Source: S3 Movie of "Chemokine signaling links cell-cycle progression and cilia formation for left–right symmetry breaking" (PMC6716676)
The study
The authors ask whether the chemokine receptor Cxcr4a has a role in left–right patterning of zebrafish embryos. They compare wild-type embryos with cxcr4a mutants, looking at Kupffer's vesicle (KV), a transient ciliated organ that forms from dorsal forerunner cells at the posterior end of the notochord, and at its cilia.

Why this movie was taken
It is the wild-type reference for a matching recording of a cxcr4a mutant. A live embryo at the 10-somite stage was embedded in 3% methylcellulose and filmed in bright field with a high-speed camera on a Leica SP8 microscope, 100× oil objective. Single panel, greyscale, no fluorescent marker; dorsal view, anterior to the top. The caption says the KV is what is filmed. Recorded at 500 frames per second and played back at 25 frames per second, so slowed about 20 times; about half of the frames in the file are repeats. No clock or scale bar is shown.

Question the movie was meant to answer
What do the cilia of KV cells do in a wild-type embryo, and where in the vesicle can any movement be seen?

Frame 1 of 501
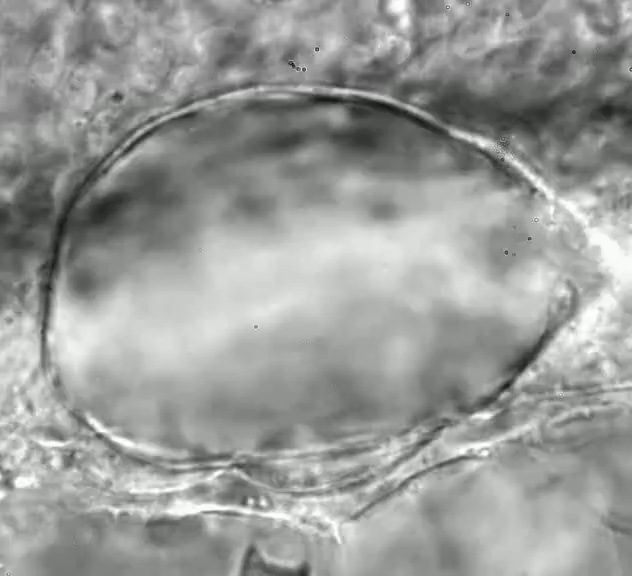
Kupffer's vesicle is the zebrafish left–right organizer, a closed, fluid-filled sac whose epithelial cells descend from the dorsal forerunner cells. From other work, most of these cells project one motile cilium into the lumen, and the fluid is drawn in behind CFTR-dependent chloride secretion. Dynein motors make the tilted cilia rotate, usually at a few tens of beats per second, and together they drive a flow that is counterclockwise in dorsal view. Cells on the left respond by lowering *dand5*, which frees Nodal signalling on that side. The experiment asks whether wild-type cilia beat and where; at 500 frames per second, each beat should be sampled many times.

In this embryo the vesicle has already inflated: a continuous, smoothly curved epithelial boundary encloses a wide, clear lumen, so the cells have sealed the cavity and accumulated fluid. Thin layers of tissue lie against its posterior side. The cilia are hard to identify in a single unlabelled frame, because they are thin and much of the vesicle's roof and floor is out of focus. The small hooked structure on the right lateral wall could be a cilium or a fold of the lining cells. One frame cannot show beating or flow, so motility remains to be tested.

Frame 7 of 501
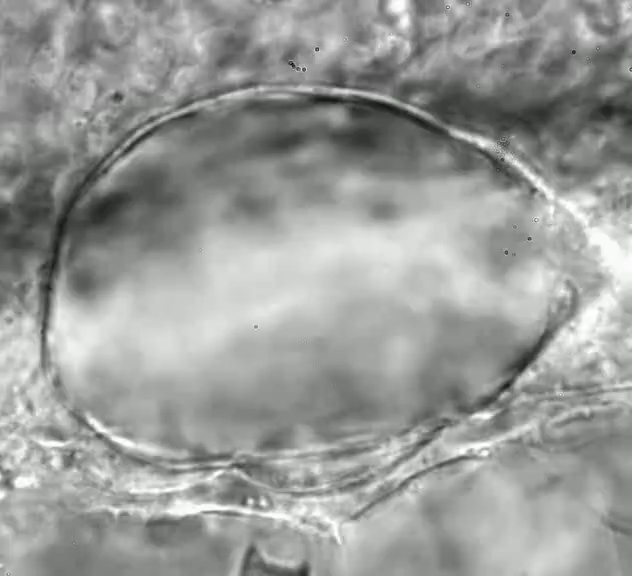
Several cilia along the vesicle wall probably start to show their beat here, although none can be seen completing a cycle. Faint dark marks beside the right half of the anterior wall, and a pale spot just inside its left part, shift slightly between the first two frames and are gone by the third. Thin shafts swinging out of focus would do this within a few milliseconds; a moving cell would not.

At one recorded frame every 2 ms, about 12 ms has passed. In other work, wild-type Kupffer's vesicle cilia beat about 40 times per second at 7–8 somites [PMC5608511], so half a turn is all that could be expected. Video coding holds much of the picture nearly unchanged in these opening frames, so stillness elsewhere says nothing about motility.

The wall, the lumen and the hooked structure hold their shape, so the hook is more likely a fold or edge of the lining cells. Flow cannot be judged, because fluid moving at 10–20 µm/s would travel only 0.1–0.2 µm.

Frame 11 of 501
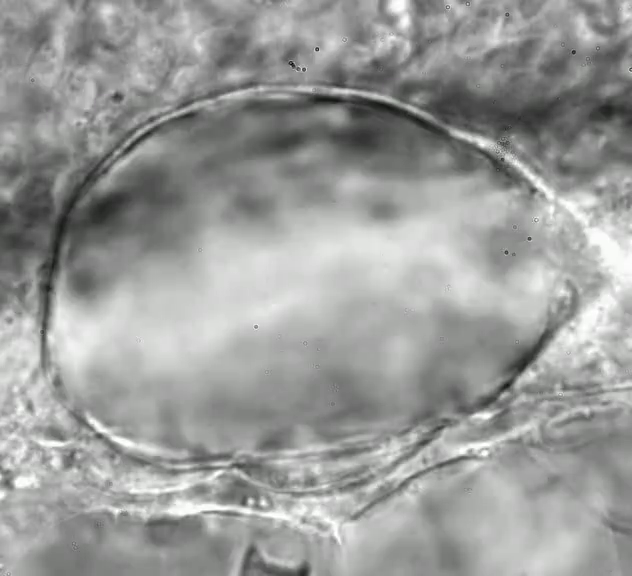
A cilium at the right lateral corner probably returns through focus for the first time. The small dark mark beside the end of the anterior wall, lost early in the movie, is back in the first part of this interval and gone again by its end. It lasts about three frames, or 6 ms, as a thin shaft sweeping through the focal plane would.

A second dark spot appears just anterior to it, against the neighbouring stretch of wall, as the first one disappears. The two sites therefore probably belong to different cilia at different points of their cycles. About 8 ms has passed, a third of a turn at 40 beats per second, so one return cannot yet give a rate.

The wall and hooked structure do not move with these marks, so the source is finer than a cell. The specks newly visible in the lumen also appear over the surrounding tissue, where image sharpness changes at the same moment, so they are not evidence of flow.

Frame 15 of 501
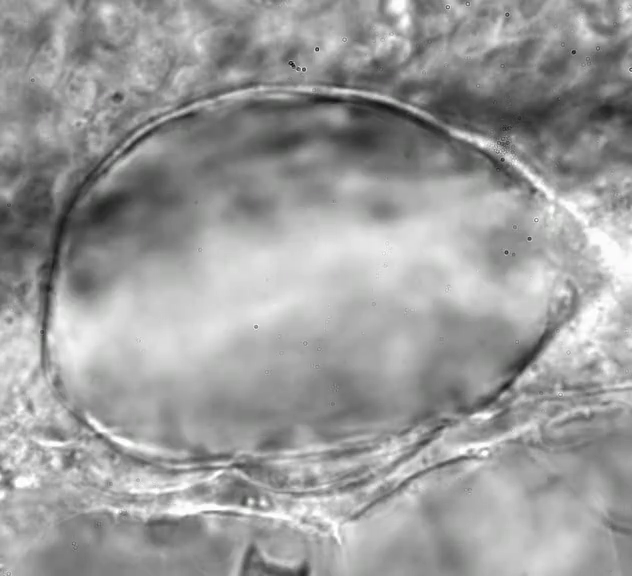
Cilia on both sides of the vesicle now show themselves in turn. The dark spot just anterior to the right corner fades, while another appears further along the anterior wall and slides away from it, into the lumen, over three frames. By the end of the interval a pale spot has appeared beside the left part of the anterior wall, and a dark one at the left posterior wall.

About 8 ms has passed, too short for a full cycle at 40 beats per second, so each site shows only a fraction of a stroke. A spot that moves smoothly by a fraction of a cilium's length in 2 ms steps fits a rotating shaft better than drifting material or a twitch of the embryo. The lining cells beneath do not move.

The mark at the right corner itself is absent throughout, as expected if its cilium is in the out-of-focus part of its cycle. The hooked structure is unmoved, and the fixed specks still give no evidence of flow.

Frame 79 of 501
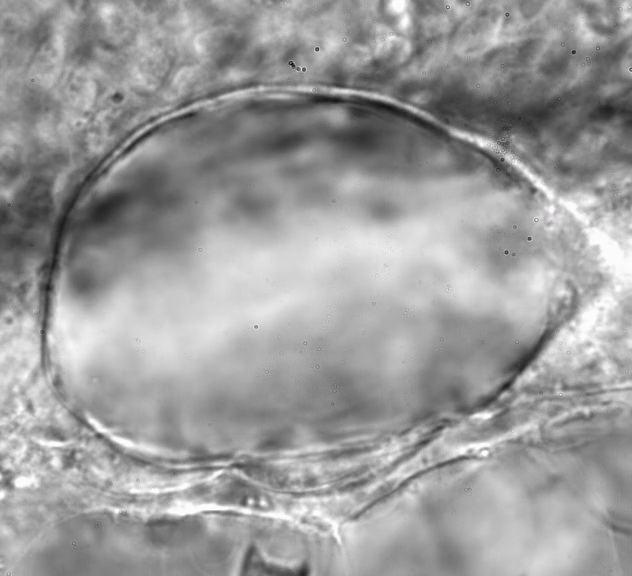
The cilia of the vesicle's lining cells are beating, on the left, anterior and right walls alike. At the right lateral corner a dark mark returns to the same place about every 8 or 9 frames, and fainter marks recur as regularly just anterior to it, further along the anterior wall and on the left wall. A cilium anchored to its cell and driven through the focal plane once per cycle would do this.

The interval lasts about 128 ms, because consecutive frames differ at these sites and each is taken as 2 ms. The corner cilium completes about seven beats in it, or 57 per second; its anterior neighbour completes about six, or 48 per second. These rates lie somewhat above the 40 ± 4 beats per second reported for wild-type vesicles at 7–8 somites [PMC5608511].

So regular a return points to dynein-driven beating. The wall and hooked structure stay put, so the embryo is not twitching. The fixed specks are not tracers, so flow is untested.

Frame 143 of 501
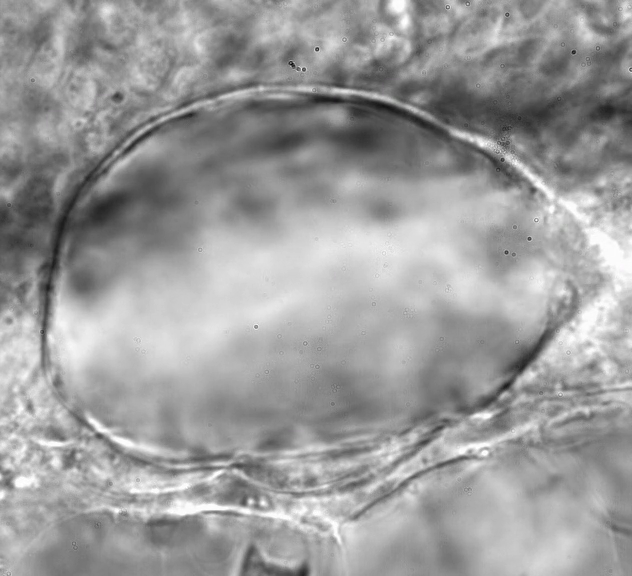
The cilia rotate rather than simply swing to and fro. Just anterior to the right corner, one cilium appears as a dark spot that travels round a small closed loop, passing each side in turn, about six times in 128 ms. Nearby, on the anterior wall, a whole shaft can be followed: its base stays narrow against the lining cell while its outer part sweeps between two limits, tracing the outline of a cone. Rotation along a tilted cone is the beat known for cilia in left–right organizers [PMC5544429].

The direction seen depends on the cell's place on the wall. In this view the looping cilia on the right anterior wall turn counterclockwise, whereas one beside the left part of the anterior wall turns clockwise. In models these cilia all turn clockwise when viewed from tip to base [PMC4980428], so the difference probably means that some are seen from behind and others from in front.

The wall and lumen are unchanged, and without drifting particles flow remains untested.

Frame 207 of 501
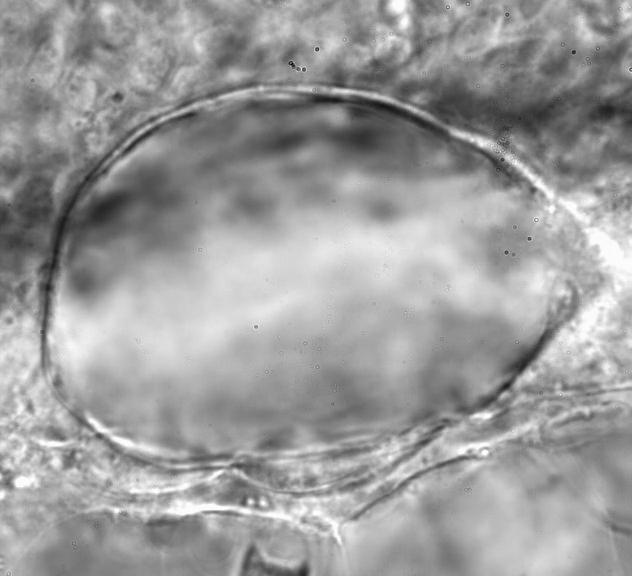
Beating cilia line much of the vesicle's circumference in this plane, and they keep beating for the whole interval, about 128 ms. Around 20 sites beat rhythmically: roughly two thirds lie on the right, from the right half of the anterior wall round the lateral corner to the right posterior wall, and the rest are spaced along the left half of the anterior wall and the left wall. Each completes between six and eight beats.

The middle of the posterior wall shows no beating site. In other work cilia are densest at the anterior-dorsal pole [PMC4980428], which could contribute, but shafts there may also lie out of focus or point along the line of sight. The lining at the right corner appears as a broad granular band, so the epithelium probably slopes through the focal plane there and brings more cilia into view.

The cells themselves hold still while their cilia turn, and the lumen keeps its shape. Flow remains untested.

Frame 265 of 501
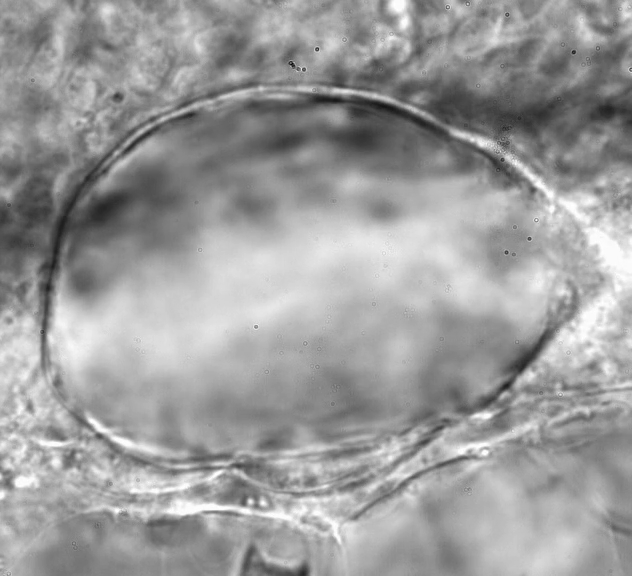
Neighbouring cilia beat at their own pace. In this interval of about 116 ms the cilium at the right lateral corner completes nearly seven turns, while the one just anterior to it completes fewer than six, so the two slip by about one whole beat against each other. Each cell's axoneme therefore appears to set its own rate, and these two are not locked together by the fluid between them.

This also makes a passive explanation unlikely. In other work about a fifth of Kupffer's vesicle cilia are immotile [PMC4980428], and such a shaft could be rocked by its neighbours, but it should then follow their rhythm. The distinct, steady rates of adjacent sites favour dynein-driven beating in each.

The hooked structure keeps its outline while a rhythmic flicker passes just inside its curve, so a beating cilium probably lies beside a stationary fold or cell edge. The rest of the epithelium is unchanged, and without drifting particles flow is still untested.

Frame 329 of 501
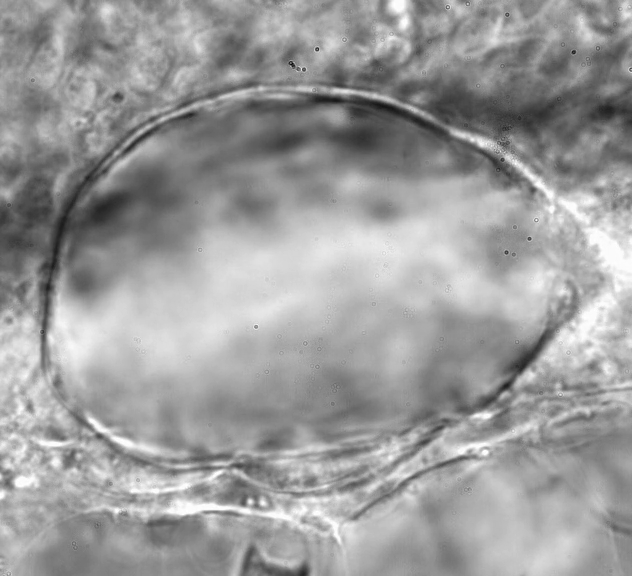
The cilium at the right lateral corner keeps a steady, fast rhythm. The dark mark beside the end of the anterior wall returns eight times in this interval, every 16–18 ms, without missing a beat, which gives about 58 beats per second. It is distinct for two or three frames in each cycle, so the shaft is near focus for roughly a third of its turn and out of focus for the rest.

Between appearances the mark moves off toward the lumen side, fades along a short arc and comes back from the opposite side, as a rotating shaft seen partly end-on would do. The regular return leaves little room for irregular bending.

Other cilia keep to different rates: those further along the anterior wall complete about six turns in the same 128 ms, against seven or eight here. The wall and hooked structure stay still, so only the cilia are moving at this speed. Flow is still untested.

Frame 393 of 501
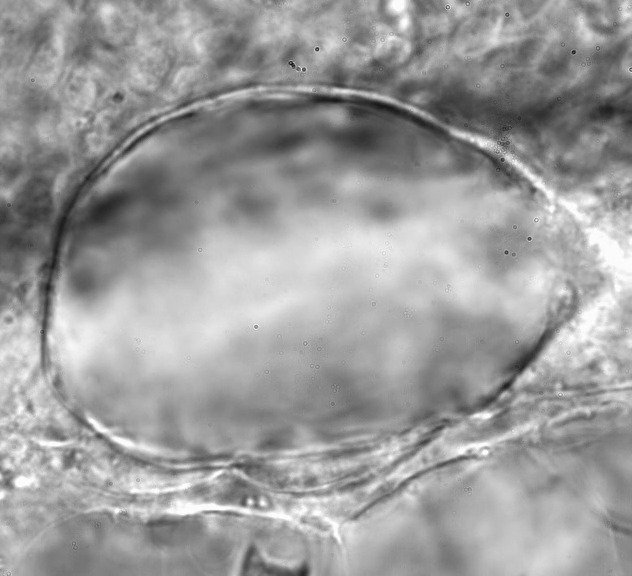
The cilia continue to rotate, and one on the right anterior wall shows how different the two halves of a turn look. In one half its shaft is a compact dark spot that slides from the wall into the lumen; in the other it is a long, faint line swinging back. The shaft is probably pointing partly along the line of sight in the first half and lying nearer the focal plane in the second, as it would on a tilted cone. In models such tilt is what turns rotation into net flow, because the shaft moves more fluid when it stands away from the cell surface than when it sweeps close to it [PMC5544429]. Which half does the work here cannot be told from one focal plane.

This cilium makes about six turns in 128 ms. The corner cilium makes seven or eight, its dark mark returning every 16–18 ms throughout. The wall, hooked structure and lumen stay still, and flow is still untested.

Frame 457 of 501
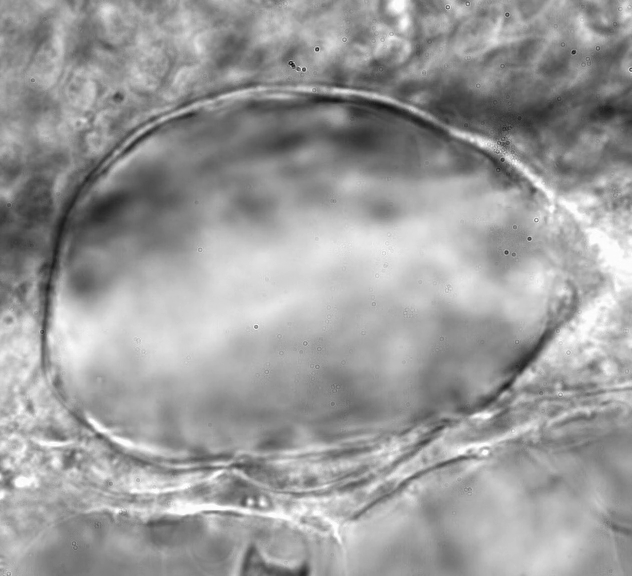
The cilia hold their individual rates, which shows how steadily the dynein motors run in each cell. The corner cilium again makes between seven and eight turns in 128 ms, as it has in nearly every comparable stretch so far, and its anterior neighbour again makes just over six. Those rates, about 58 and 49 beats per second, have stayed within a few per cent.

The two sides of the vesicle beat alike. A cilium on the left posterior wall makes just over seven turns, close to the corner cilium on the right, while a cilium on the left anterior wall and one on the right anterior wall both make about six. Nothing here suggests that one side beats faster, which fits the view that left–right differences in flow come from where cilia lie and how they tilt rather than from their rates.

The adjoining wall and hooked structure stay still, so the beating is confined to the cilia, and flow remains untested.

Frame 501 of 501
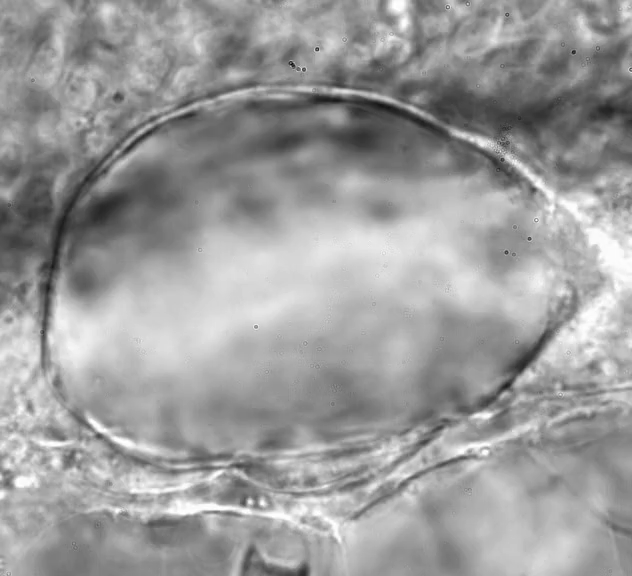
The cilia are still beating without pause in the last 88 ms. The corner cilium's dark mark returns five times, every 16–18 ms, its anterior neighbour completes about four loops, and cilia on the left wall and the anterior wall keep pace with their earlier rates. On the anterior wall a whole shaft can again be seen sweeping across its cone.

Over about one second, this wild-type vesicle shows rhythmic rotation of anchored cilia at around 20 places along its left, anterior and right walls, at about 46–60 beats per second. The wall has not moved with them, so neither muscle nor epithelial movement is responsible.

The beating should stir the lumen, but no particle drifts there to report it, so flow itself is not shown. Cilia on the roof, on the floor and along the middle of the posterior wall may be out of focus, so the absence of visible beating there does not make them immotile.

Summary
Kupffer's vesicle is a closed epithelial sac whose cells, from other work, secrete fluid into the lumen and drive a counterclockwise flow with dynein-powered, rotating cilia. The movie covers about 1 s of real time, at 2 ms per frame. Throughout it the wild-type vesicle stayed inflated and its wall held still while its cilia beat. Over the first 28 ms (frames 1–15), single marks came and went at sites on both sides. From frame 15 onward, about 20 sites along the left, anterior and right walls showed steady rhythmic beating, each at its own rate between about 46 and 60 beats per second. At the right lateral corner a dark mark returned every 16–18 ms to the end. Some shafts could be followed round a closed loop or sweeping across a cone. No drifting particles reported flow.

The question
The movie answers this. Wild-type cilia rotate continuously from anchored bases, and the movement can be seen along the left wall, the anterior wall and, most densely, the right wall round the lateral corner. The evidence is the regular return of marks across frames 15–501; the still frames above, taken singly, cannot show it. The rates assume that every frame is a new 2 ms exposure, which the lack of repeats at beating cilia after the opening frames supports. They are somewhat above the 40 ± 4 beats per second reported at 7–8 somites [PMC5608511], perhaps because of stage or temperature. Flow is not shown. The lack of visible beating in the middle of the posterior wall, and in the out-of-focus roof and floor, does not show immotile cilia. Comparing site number or rate with the mutant would need the same focal plane and several embryos.

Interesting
1. Adjacent cilia kept different rates: the corner cilium beat about 58 times per second and its anterior neighbour about 49, slipping by more than one beat in every 128 ms. Each cell probably sets its own pace, with high confidence that these two are not locked. Cilium length or dynein content could explain the difference. Filming Arl13b-GFP cilia at high speed, with length and rate measured for each, would test this.

2. Several loops on the right anterior wall turned counterclockwise in this view, and one on the left anterior wall turned clockwise. If all turn clockwise seen from tip to base, as models assume [PMC4980428], the right ones are seen from behind and the left one from in front. Confidence is moderate, because a tilted cone seen obliquely can mislead. Imaging cilia with basal bodies in three dimensions would settle it.

3. About two thirds of the beating sites lay on the right, where the vesicle tapers and its lining looks broad and granular. A sloping epithelium that brings more cilia into focus is more likely than a truly right-sided enrichment, with moderate confidence. The hooked structure there stayed still while a cilium probably beat inside its curve, so it is likely a cell fold. A focal series, paired with a fixed acetylated-tubulin map, would test both.

